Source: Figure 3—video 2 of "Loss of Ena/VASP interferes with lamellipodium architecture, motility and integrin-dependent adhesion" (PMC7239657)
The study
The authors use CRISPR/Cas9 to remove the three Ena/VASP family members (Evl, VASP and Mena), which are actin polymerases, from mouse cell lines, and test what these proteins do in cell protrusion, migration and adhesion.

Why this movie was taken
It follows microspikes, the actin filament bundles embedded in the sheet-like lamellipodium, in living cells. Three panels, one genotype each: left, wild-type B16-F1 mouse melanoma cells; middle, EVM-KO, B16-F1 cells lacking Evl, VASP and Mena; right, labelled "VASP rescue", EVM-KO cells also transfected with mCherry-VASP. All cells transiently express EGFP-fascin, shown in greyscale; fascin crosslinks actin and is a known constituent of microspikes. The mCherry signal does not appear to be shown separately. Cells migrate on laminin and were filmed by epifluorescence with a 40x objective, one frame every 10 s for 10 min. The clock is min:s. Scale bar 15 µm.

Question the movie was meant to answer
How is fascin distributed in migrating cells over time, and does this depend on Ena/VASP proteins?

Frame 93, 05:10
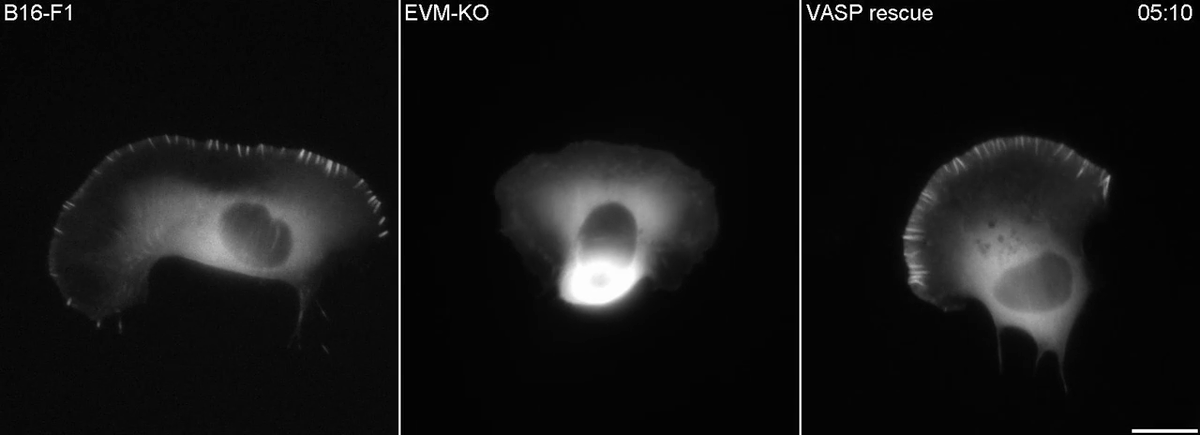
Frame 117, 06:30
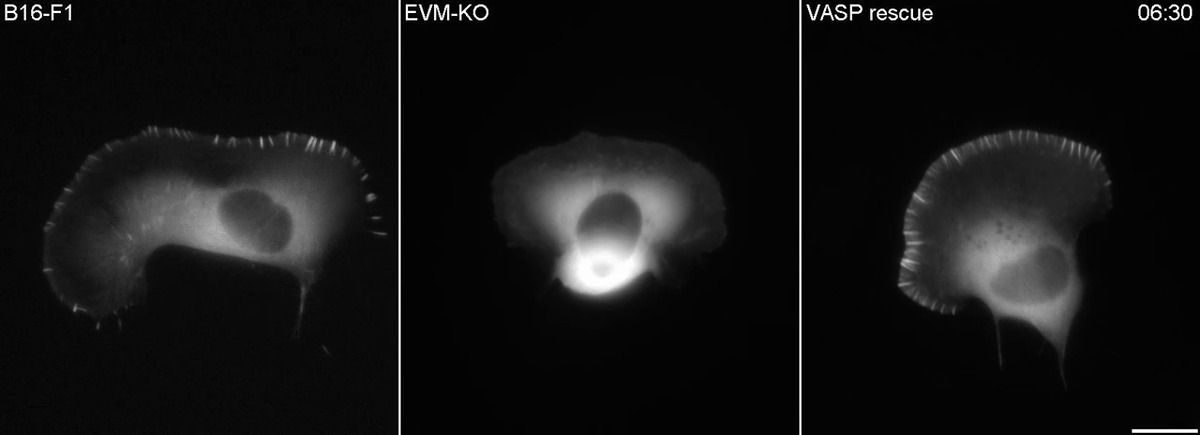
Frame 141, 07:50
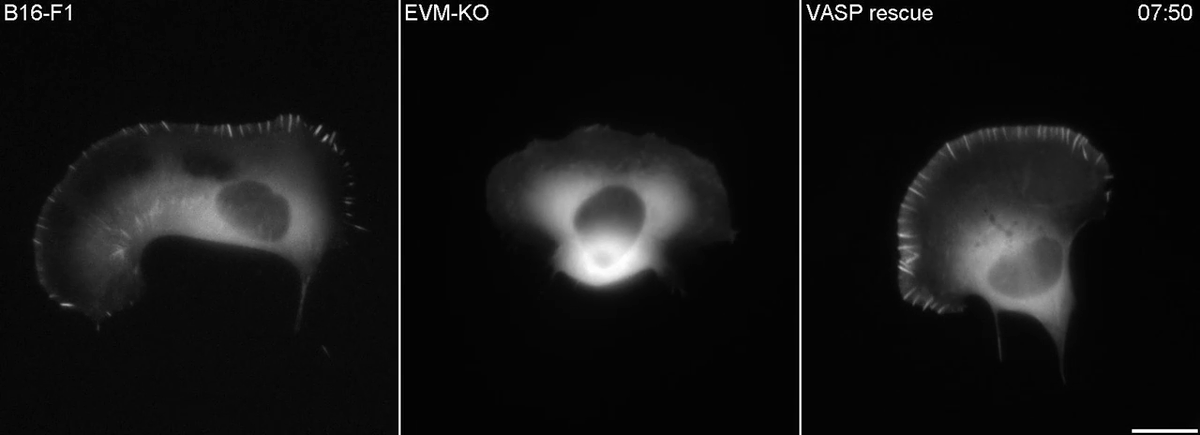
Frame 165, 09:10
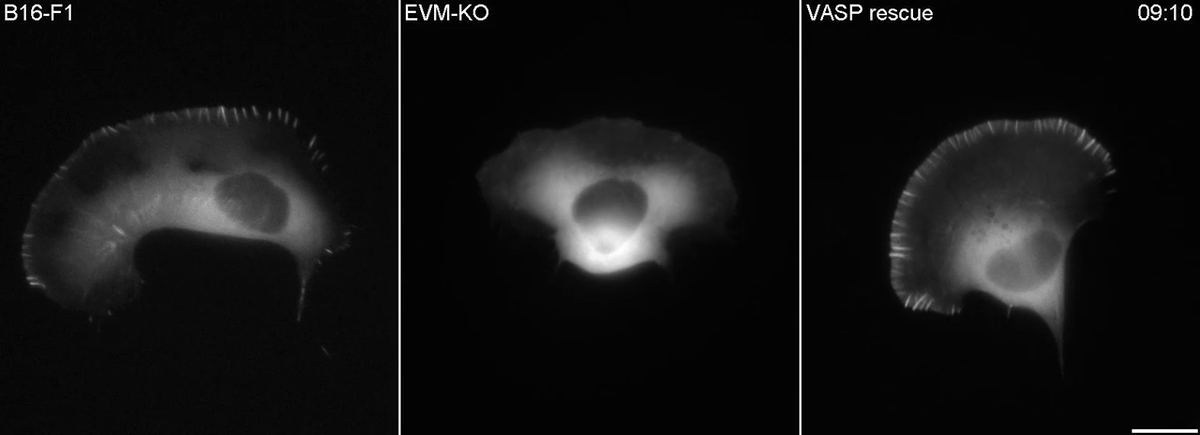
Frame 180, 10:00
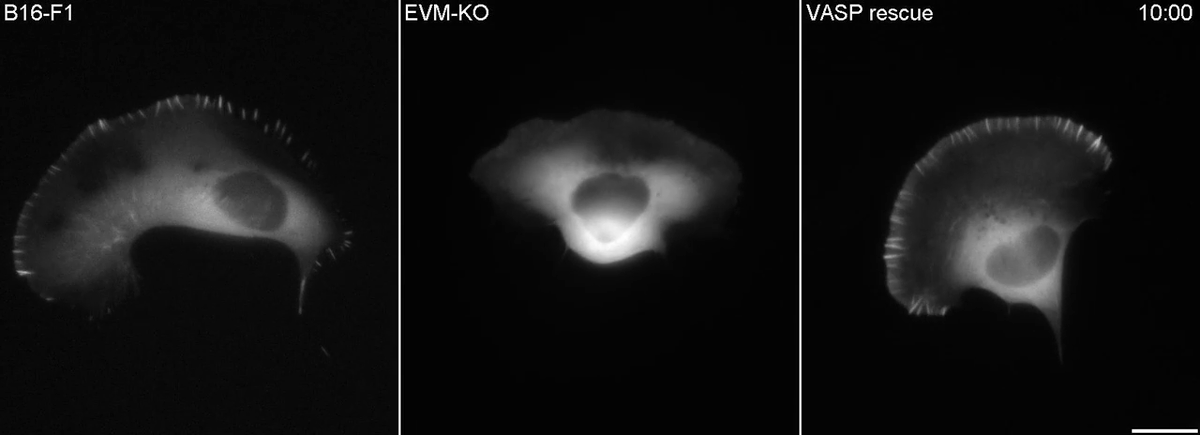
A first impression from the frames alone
Fascin bundles beyond the visible edge stay ordered, perhaps inside an undetected thin sheet. Seen: the bundles form an evenly spaced row, keep their roughly perpendicular orientation and shift inward together along a smooth curve, with almost no signal between them. Inference: collective motion suggests they remain embedded in a very thin lamellipodium with too little soluble EGFP-fascin to see. Independent retraction fibres anchored to the substrate would be expected to stay put. This weakens the reading in the notes that bundles outlast the sheet, and raises the question of why soluble fascin leaves that sheet so completely.

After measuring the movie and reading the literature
Actin bundles retreat with a faint cell edge
When one side of one crawling melanoma cell collapsed, its row of short actin bundles slid backwards close to the rim of a faint but measurable sheet, some still partly inside it and others increasingly sticking out, and nothing in the film shows whether a membrane lay between them.

The test that would settle this, a membrane image of the collapsing shoulder, does not exist in the data. What follows concerns one event in one wild-type cell.

The reader saw fascin bundles beyond the visible edge moving inward as a row, and inferred an undetected thin sheet. The motion is real: 6 of 6 tracked bundles moved 1.2-6.6 µm, while debris on the substrate stayed within a pixel. Spacing is irregular, and the bundles do not start together.

The sheet is detectable. Brightened, a dim zone reaches the row. Signal between bundles is 14-16 grey levels inboard and about 9 outside; above extrapolated haze it falls from 3-4 levels to nothing about 2 µm outside the bundle centres. The shoulder dimmed from 34 to 15 but did not lose fascin signal. The reader's puzzle, why soluble fascin leaves completely, falls away. That dimness means thinness is inference.

The reader's argument that retraction fibres would stay put also fails. Clearly stranded LifeAct spikes moved inward in 3 of 3 tip tracks, and the stranded VASP-rescue row in 4 of 4, though drift in the rescue panel could not be checked.

Where is the edge? At healthy fronts it lies 0.68 µm outside bundle centres. At the shoulder it passes from +0.68 to -0.45 µm during collapse. In the rescue row it is at -2.05 µm. Thus the sheet withdraws past the bundles by about a micrometre while the upper ones retreat 3-7 µm. Individually the picture is mixed: the edge holds its place for 2 of 6 bundles, slips behind 2, and is well inside the last 2 throughout. This goes against my first, wider statement that the edge travels with the row. The method also misread part of its LifeAct control, where direct measurement shows spikes 2.5-5.9 µm clear of the edge.

I therefore favour, at about 60%, ordinary lamellipodial retraction with graded exposure of microspikes, against 25% for stranded fibres over most of the row and 10% for an unseen sheet.

The paper uses the movie only to show that fascin bundles need Ena/VASP; its fixed fascin images already show bundles at a dim rim, and the microspike supplements give counts and lengths. The nearest paper I opened follows filopodia through lamellipodial retraction cycles. What is left is a modest live example, seen once.

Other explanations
(a) Free-standing retraction fibres over bare substrate for most of the row and time: about 25% (raised). For: E and F exposed throughout, B and D exposed by the end, so 4 of 6. Against: A2 and A; row median of only -0.45 µm against -2.05 in the rescue row.

(b) An undetected sheet reaching past the tips (the reader's version): about 10%. For: cannot be excluded without a membrane marker. Against: excess signal about zero beyond 2 µm outside bundle centres, so nothing calls for it.

(c) Haze or halo mistaken for a sheet: about 5%. Against: plateau with a drop at the row. For: excess is only 2-4 grey levels in compressed 8-bit epifluorescence.

THE READER'S TEST, 'retraction fibres stay put', fails. LifeAct spikes, visibly stranded with scalloped membrane between them, move inward in 3 of 3 tip tracks, net 1.3-2.2 µm/min; tips 1 and 3 first hold still for about 40 s or more. A second tracker followed only f1 and f4 to the end (net 2.5 and 4.3 µm). The rescue row moves in 4 of 4 tracks, 1.4-3.0 µm/min, with panel drift untested. Collective inward motion therefore does not show embedding.

POSITIVE-CONTROL WEAKNESS: the gap-edge method misread part of the LifeAct control: f1 goes from -1.5 to -0.1 µm, and the late group median is -0.68 with only 48% beyond the base, although direct tip-to-edge measurement gives 2.5-5.9 µm.

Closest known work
Nearest paper opened: PMC4167701 (passages). Filopodia and their adhesions in spreading fibroblasts during lamellipodial advance and retraction cycles. Same: bundles at an edge whose sheet withdraws locally. Differs: cell type, integrin marker, question of adhesion growth. 
PMC2682576 (passages): B16F1, membrane and actin markers often retract together in I-BAR filopodia. Same line and co-retraction; differs in forced filopodia and no sheet collapse. 
PMC7239657 (opened): source; same cells and marker, does not follow retraction. 
PMC7296148 (opened, my words found nothing; abstract only): backward flow and lateral bundle drift. 
PMC10047565 (abstract only, not opened): filopodium formation in capping-protein-deficient B16-F1. 
LEFT AS NEW: only the live, graded exposure of fascin bundles along one collapsing shoulder. That microspikes and filopodia can become retraction fibres, and that thin sheets look dim in widefield, is established knowledge from memory; my searches returned no paper testing either.

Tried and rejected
Stage drift in the wild-type panel: rejected. Rescue-panel drift: test failed, no fixed feature. Splicing: regular frame tripling only. Even spacing: rejected. Motion as proof of embedding: rejected. Complete loss of soluble fascin: rejected. My own first claim that the edge travels with the bundles: narrowed, since it holds in 2 of 6. Individual tracking of healthy-front bundles: 9 of 10 lost, replaced by per-image detection. In that test the rescue front gave only 4 detections and is not used. Gap-fraction medians: shoulder 0.45, same place earlier 0.91, fronts 0.64-0.82, rescue row 0.27, LifeAct 0.19; fronts carry high haze, so this is a rough measure. Phase-contrast movie: uninformative.

